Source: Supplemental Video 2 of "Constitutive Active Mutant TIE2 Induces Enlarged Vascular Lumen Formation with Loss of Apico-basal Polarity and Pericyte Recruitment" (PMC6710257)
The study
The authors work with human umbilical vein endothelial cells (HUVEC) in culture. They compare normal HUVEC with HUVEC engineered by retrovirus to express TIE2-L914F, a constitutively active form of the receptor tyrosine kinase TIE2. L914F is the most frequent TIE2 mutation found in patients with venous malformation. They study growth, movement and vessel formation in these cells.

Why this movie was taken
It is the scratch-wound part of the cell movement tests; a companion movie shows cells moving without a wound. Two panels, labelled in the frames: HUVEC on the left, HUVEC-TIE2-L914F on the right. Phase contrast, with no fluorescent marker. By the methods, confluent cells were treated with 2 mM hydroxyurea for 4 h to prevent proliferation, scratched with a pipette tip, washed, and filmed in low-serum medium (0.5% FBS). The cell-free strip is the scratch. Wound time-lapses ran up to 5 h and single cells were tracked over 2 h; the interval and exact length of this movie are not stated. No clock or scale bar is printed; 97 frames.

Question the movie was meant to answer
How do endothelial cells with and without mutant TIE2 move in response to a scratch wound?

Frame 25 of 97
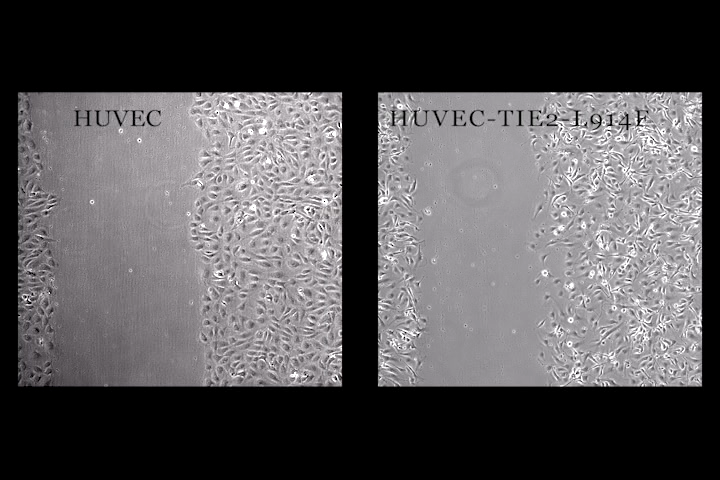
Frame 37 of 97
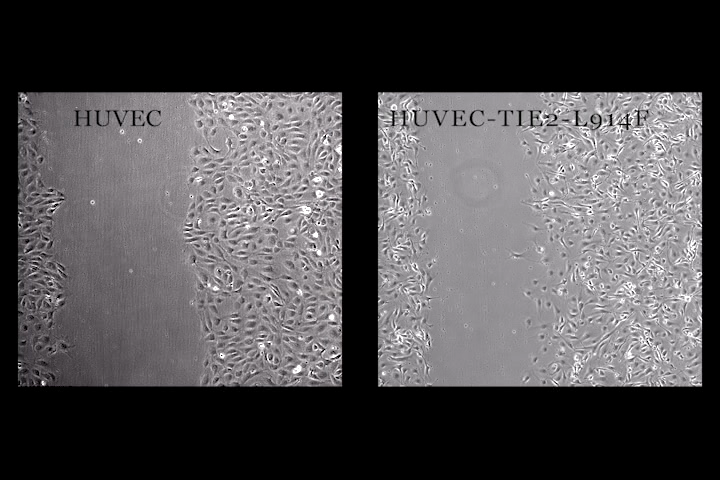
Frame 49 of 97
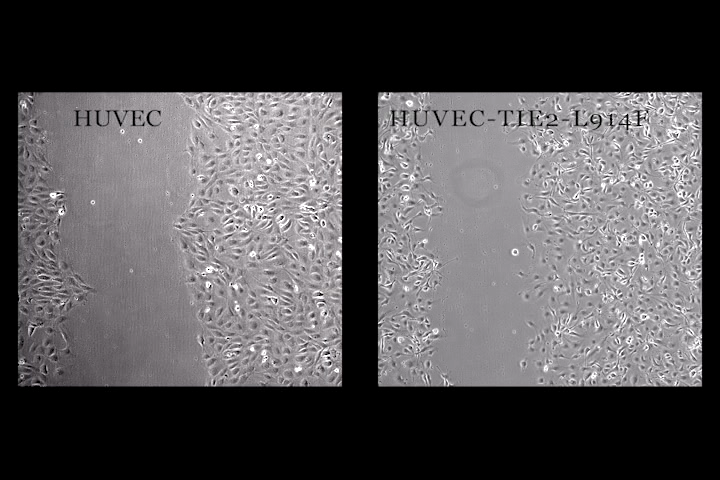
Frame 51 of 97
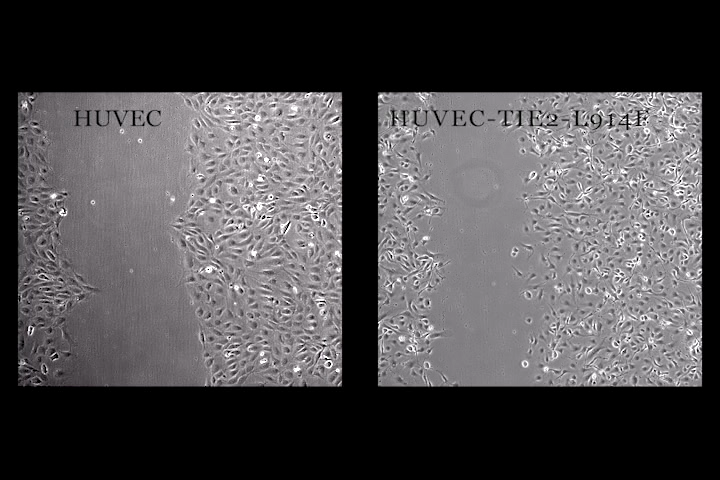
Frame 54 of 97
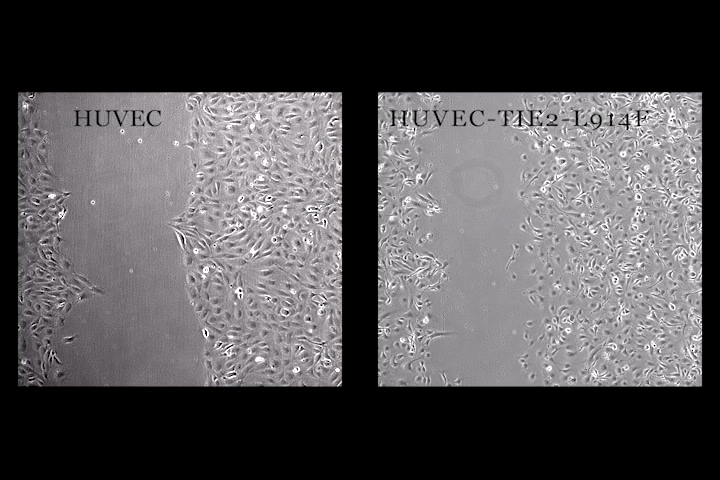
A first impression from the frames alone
Mutant cells move much more inside the layer than their border gains: motility is uncoupled from closure. Seen: after frame 25 the mutant interior rearranges almost completely from one true image to the next (about 30% of small patches stay recognisable, against about 85% in control), yet the two gaps then narrow by similar amounts. Known: collective closure depends on sharing direction through junctions as well as on cell speed. Inference: constant TIE2 signalling may raise motility while most of the extra motion cancels out because neighbours do not share direction. A simple 'faster' or 'slower migration' reading of a scratch assay would miss this.

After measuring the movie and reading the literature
Mutant vessel cells move more, advance little extra
In one scratch-wound movie, one field of each kind, vessel-lining cells with an always-on TIE2 receptor shift about twice as far between images as normal cells, but a smaller share of that movement points toward the wound, so after the first quarter the gap closes only slightly faster than normal.

Endothelial cells close a scratch by crawling, and gap closure depends on how far cells move and how much of that movement points into the gap. The reader proposed that TIE2-L914F cells move much more while their border gains little.

What cannot be tested comes first. There is one field per genotype, no wild-type TIE2 or inhibitor, no nuclear label and no stated interval, so cause and mechanism remain open.

The movie holds 65 true images per panel. After frame 25 the mutant interior takes larger steps in 46 of 46 image pairs, 1.64 against 0.82 px RMS, with 69% against 99% of patches matched. The reader's 30% against 85% overstates this. The ratio agrees with the authors' 2.1-fold front-cell speed.

The border claim is half right. After frame 25 the mutant still closes more, 57-63 against 45-52 px; before it, 48-49 against 13-25 px, while retracted edge cells re-spread. Overall the mutant gains 1.3-1.5-fold, less than the 2.8-fold in Fig. 1B.

The share of movement pointing to the wound is 0.24 in mutant and 0.55 in control: lower in 40 of 46 pairs, 6 of 6 time blocks and 3 of 3 row thirds. Taking control images two apart matches step size and leaves it lower in 43 of 46, so a different interval cannot explain it. Absolute drift is about equal, larger in mutant in 22 of 46 pairs. The wound response is diluted, not lost.

Several results limit the interpretation. Neighbour agreement is lower in only 33 of 46 pairs with whole-pixel steps, and correlation after removing drift is near zero in both panels, so a coupling defect is not shown. Early near-edge mutant agreement is close to control, and the mutant share rises to 0.42 at the end. The mutant layer started with holes, and its deep cells first moved away from the wound; this may explain part of the effect.

Deep in the layer, woundward drift is present at frames 16-30 in 3 of 3 control thirds and 0 of 3 mutant thirds. Its later course differs between my estimators, so only a delay of uncertain length is seen.

The companion movie without a wound also shows more mutant movement, against the authors' pooled data, with debris as a bias.

The paper already reports faster, unpolarised, randomly directed cells. Backward waves of directionality are known, and Met activation strengthens them. What remains new is a modest interior measurement from one movie.

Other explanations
Retracted, hole-ridden mutant layer at frame 1: mutant deep cells first move away from the wound (3 of 3 row thirds, -0.31 to -0.37 px, frames 1-15), as in hole filling, and the directed share recovers late. Against: larger steps persist to frame 97 and the share is lower in 6 of 6 blocks. About 40% as the main cause of poor direction.
Different frame intervals: could explain step size, not direction; control two images apart keeps its directed share of 0.55. The 2-fold step ratio agrees with the authors' 2.1-fold front speed but does not prove equal intervals. About 15% for step size, under 5% for direction.
Matching artefact: degraded-control and threshold-free tests reduce but do not remove the contrast. About 10%.
Magnification or stage drift: similar texture scale and blob density, jitter at most 0.11 px. About 5%.
Specific loss of neighbour coupling: not resolved. About 15%.

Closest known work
Nearest: PMC6710257 (source, opened): same cells; faster, unpolarised, random movement at the front. Left as new: only the measurement in the layer interior of this one movie, that doubled steps come with about unchanged drift.
PMC4109844 (opened, first part): backward waves of directionality and coordination in wounded epithelial and tumour sheets, strengthened by Met activation; different cells and receptor, opposite effect.
PMC11303492 (opened at migration passages): TIE2-L914F iPSC-derived endothelial cells migrate more and align less with flow; no wound-layer direction analysis in the passages read.
PMC10235597 (opened at migration passages): end-point scratch assays on HUVEC TIE2-L914F with a UGCG inhibitor.
PMC8064576 (search abstract only, not opened): scratch versus barrier removal in pulmonary artery endothelium.

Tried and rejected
First gap segmentation failed on the striped control panel; the second lost part of the late control gap; replaced in a check. Mean frame difference not used (brightness flicker). Mutant matching at lags 2-3 rejected (10-20% of patches match). A neighbour-coupling defect was tested and not supported. A long delay of inward spread, to frames 73-96, was narrowed after row-third counts disagreed. Search on PI3K-mutant endothelial collective migration found nothing directly comparable.

